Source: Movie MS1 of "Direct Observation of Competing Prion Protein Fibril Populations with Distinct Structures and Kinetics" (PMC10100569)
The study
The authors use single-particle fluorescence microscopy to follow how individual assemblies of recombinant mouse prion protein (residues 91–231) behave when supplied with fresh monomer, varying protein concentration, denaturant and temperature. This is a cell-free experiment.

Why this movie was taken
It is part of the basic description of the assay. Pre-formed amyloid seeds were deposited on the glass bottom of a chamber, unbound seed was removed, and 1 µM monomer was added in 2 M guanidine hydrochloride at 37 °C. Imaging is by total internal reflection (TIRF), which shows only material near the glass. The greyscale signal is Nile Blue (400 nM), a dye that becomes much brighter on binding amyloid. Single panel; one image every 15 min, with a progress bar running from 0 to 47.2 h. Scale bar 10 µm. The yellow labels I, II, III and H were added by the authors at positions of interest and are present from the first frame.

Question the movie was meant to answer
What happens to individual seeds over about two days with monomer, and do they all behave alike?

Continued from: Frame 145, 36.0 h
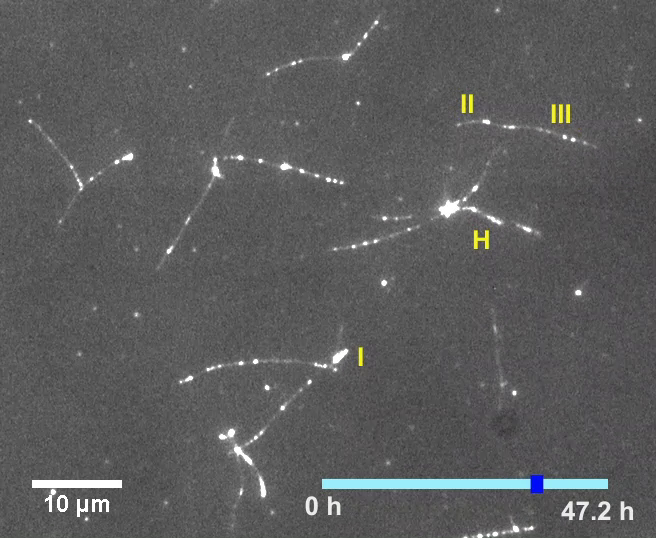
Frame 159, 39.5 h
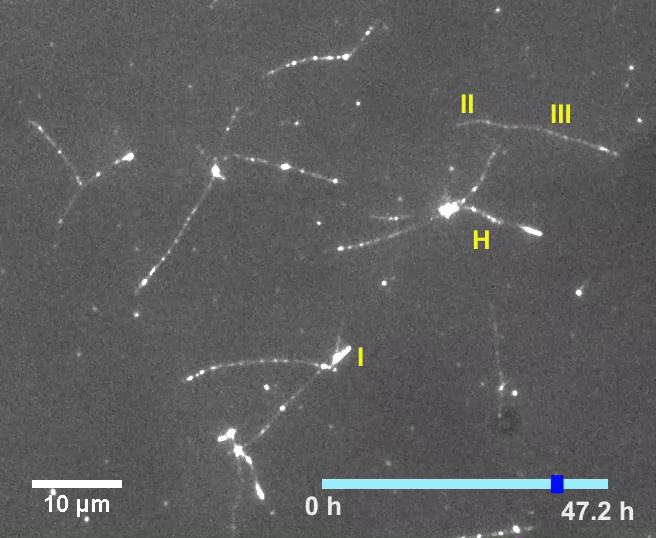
The III-side end of the II–III fibril resumes templating after a second long rest, about nine hours this time. It barely moves until roughly 37.0 h, adds about 2.3 µm by 38.2 h, about 1.8 µm per hour, then nearly stops, while the II-side end stays put. The same end has now stopped and recovered repeatedly, so long inactivity looks like a recurring reversible state, not a one-off obstacle such as a single trapped particle. The lower end of the fibril below H also restarts at about 37 h, after resting since about 11 h, and gains over 1 µm.

The late-starting seed's lower arm adds about 2.2 µm by 37.2 h, then slows and nearly rests after 38.2 h, having gained some 3.5 µm. The separate thin segment above this seed lengthens by over 1 µm at its far end from about 38.7 h. A dark gap still separates the two, so it may be an independent fibril. I's stout bright rod lengthens by about 0.4 µm, still far slower than thin ends, while I's thin arms and H's long thin arm rest.

The outer part of H's thick arm brightens again by 36.5 h and mostly stays bright and in place, still consistent with a tethered arm settling.

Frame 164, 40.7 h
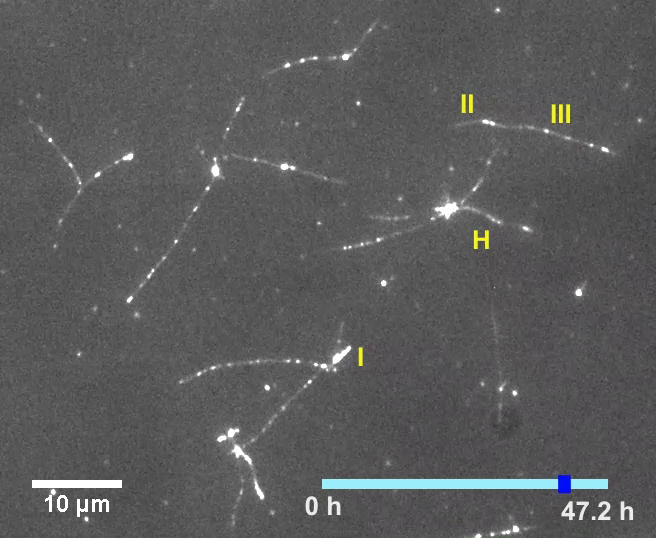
Two neighbouring ends are now templating at once. The late-starting seed's lower arm leaves its brief rest and advances fairly steadily by about 1.2 µm, while the separate segment above the seed adds a similar amount at its far end, with shifting beads making its exact pace less certain. Their overlap fits ends that switch independently. At roughly 1 µm per hour each, they run slightly below the usual active rate, but brief unresolved pauses could account for that, and two growing ends this late still argue against monomer exhaustion.

Most other ends rest, including both ends of the II–III fibril, I's thin arms and H's long thin arm, although beads keep moving along these fibrils without comparable lengthening.

The outer part of H's thick arm stays bright until 40.5 h, then collapses to a dim line with a single bead by 40.7 h. So abrupt a loss along the same path fits renewed lifting or tilting better than gradual disassembly; the settling at 36.5 h was not permanent.

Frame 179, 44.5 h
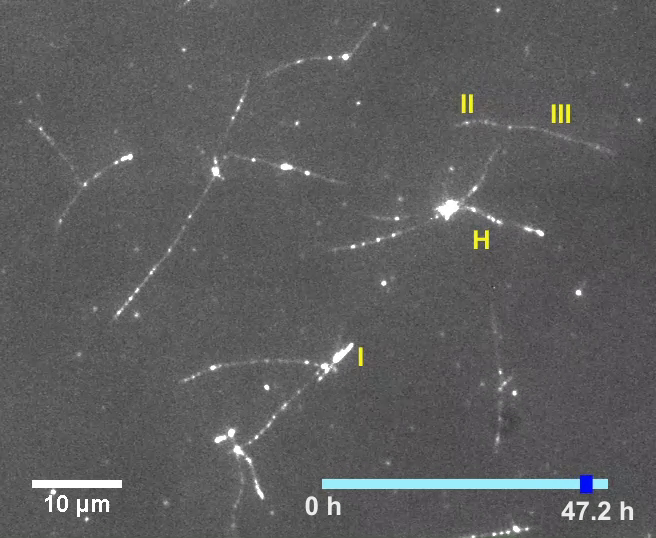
The late-starting seed's lower arm and the separate segment above it finish a burst of templating and then nearly stop. The lower arm gains about 2 µm, mostly by 42.5 h, then creeps forward. The upper segment waits until about 41.5 h, adds a little over 2 µm by 43.2 h, and then rests. Its tip is still about 2 µm short of the uppermost fibril, so collision does not explain this pause.

The fibril below H continues the growth begun near 37 h at its lower end: it reaches some 2.5 µm farther by 42.5 h, close to the usual active rate, and emerges beyond a dark patch that had weakened its signal. At I a new thin arm starts from the companion at about 43 h and is over 1 µm long by 44.5 h, so fresh monomer is still being added; the stout rod beside it keeps lengthening slowly.

The II–III fibril loses most of its beads but keeps its length, again pointing to dye binding or surface contact. The outer part of H's thick arm brightens by 43.2 h, fades at 44.0 h and returns by 44.5 h, too reversible for growth or disassembly and consistent with tilting.

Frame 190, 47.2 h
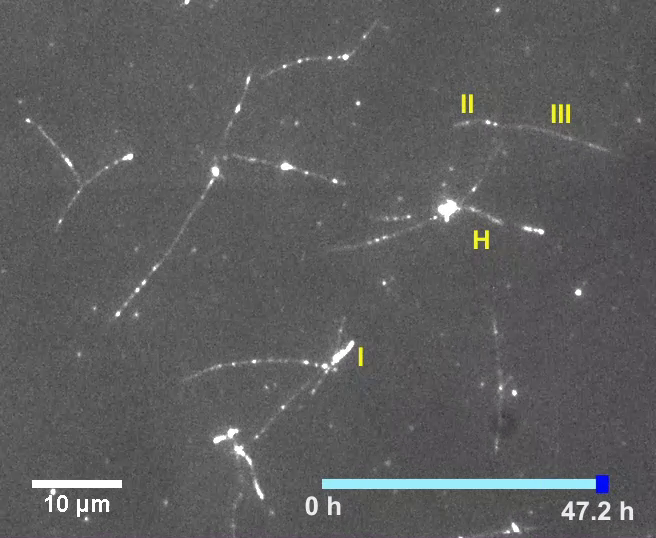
Most long fibrils are resting as the experiment closes, but templating has not stopped. The late-starting seed's lower arm, the segment above it, both ends of the II–III fibril, the fibril left of H and I's two long arms end within about half a micron of where they were, despite changing beads. Yet the new thin arm at I gains a further 1–1.5 µm and reaches about 3 µm, still lengthening in the last hour, and the stout rod beside it creeps on. Monomer is therefore not exhausted; overlapping pauses, as at 22 h, explain the lull better, although a modest fall in monomer or ageing of older ends cannot be excluded.

I's thin upper projection, already about 3 µm long but faint, gains a bright bead near its tip at 45.0 h and shows about half a micron farther out. An existing fibril probably regained dye or surface contact there, supporting dimming without dissolution.

Over two days, then, seeds under shared conditions did not behave alike. Active thin ends often grew at similar speeds, but differing delays and reversible pauses gave very different lengths, one bright seed grew only about 2 µm as a stout rod, and some seeds never visibly elongated.

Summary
Amyloid ends probably template monomer refolding: each added molecule recreates the docking surface for the next. Nile Blue reports the assembled product. At 0 h nearly all seeds were compact. Some elongated within 0.5 h, while one bright seed carried only short stubs until about 23.5 h, then built an arm of roughly 19 µm by 47.2 h. Active thin ends often advanced about 1–1.8 µm per hour, between pauses lasting about ten hours or more. By contrast, I's larger seed became a stout, bright rod that gained only about 2 µm in all. The II–III fibril stalled until 8.5–9.2 h, grew past III by 14.7 h, restarted near 26 h and 37 h, and ended about 18 µm long. Most ends rested around 22 h but later recovered, and a new thin arm at I grew from about 43 h to the last frame, so monomer was never exhausted. H and I became multi-armed clusters, and brighter, thicker arms appeared from about 10.2 h. Abrupt appearances, fading and the apparent break at H (29.2 h) probably reflect landing, dye binding or movement through the TIRF layer, since growth or breakage was not established.

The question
Seeds clearly did not all behave alike. Some became long fibrils, some multi-armed clusters, one a slow stout rod, and a few stayed compact, including the one between H and I throughout 0–47.2 h. Start times also differed: the II–III fibril was long by 11.7 h, whereas the late-starting seed's lower arm, absent at 19.2 h, was prominent by 33.0 h. Intervening frames show stop-and-go growth at individual ends. The movie answers clearly that behaviour is diverse, but only partly why: it cannot separate structural types from blocked ends, surface contact or clustering, and unresolved or out-of-layer growth could be missed. Whether I, II, III and H mark different fibril types is my guess.

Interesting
1. Ends recover from long stalls at near-normal speed. This could mean misfolded caps, or a slow change in the end's structure. I am confident of the pauses, not of their cause. Pause and growth durations across monomer and guanidine concentrations could separate these, with unattached fibrils controlling for glass.

2. The II–III fibril gained about 14 µm beyond its seed toward III but only 3.4 µm toward II, although both ends grew. Its ends may differ structurally, or one may be obstructed. I am moderately sure of the asymmetry, unsure that it is intrinsic. Two-colour monomer pulses on many isolated, weakly attached fibrils could test this.

3. I's stout, unbeaded rod crept at under about 0.1 µm per hour beside thin beaded arms that grew over ten times faster when active, and H also carries thin arms and a bright, thick one. These could be distinct amyloid packings or bundles sharing a cluster. I am confident of the rate difference at I, but not of its cause; H's thick arm later dimmed and may have landed. Correlated super-resolution and AFM, then denaturant resistance and reseeding, would help distinguish bundles from inherited structures.

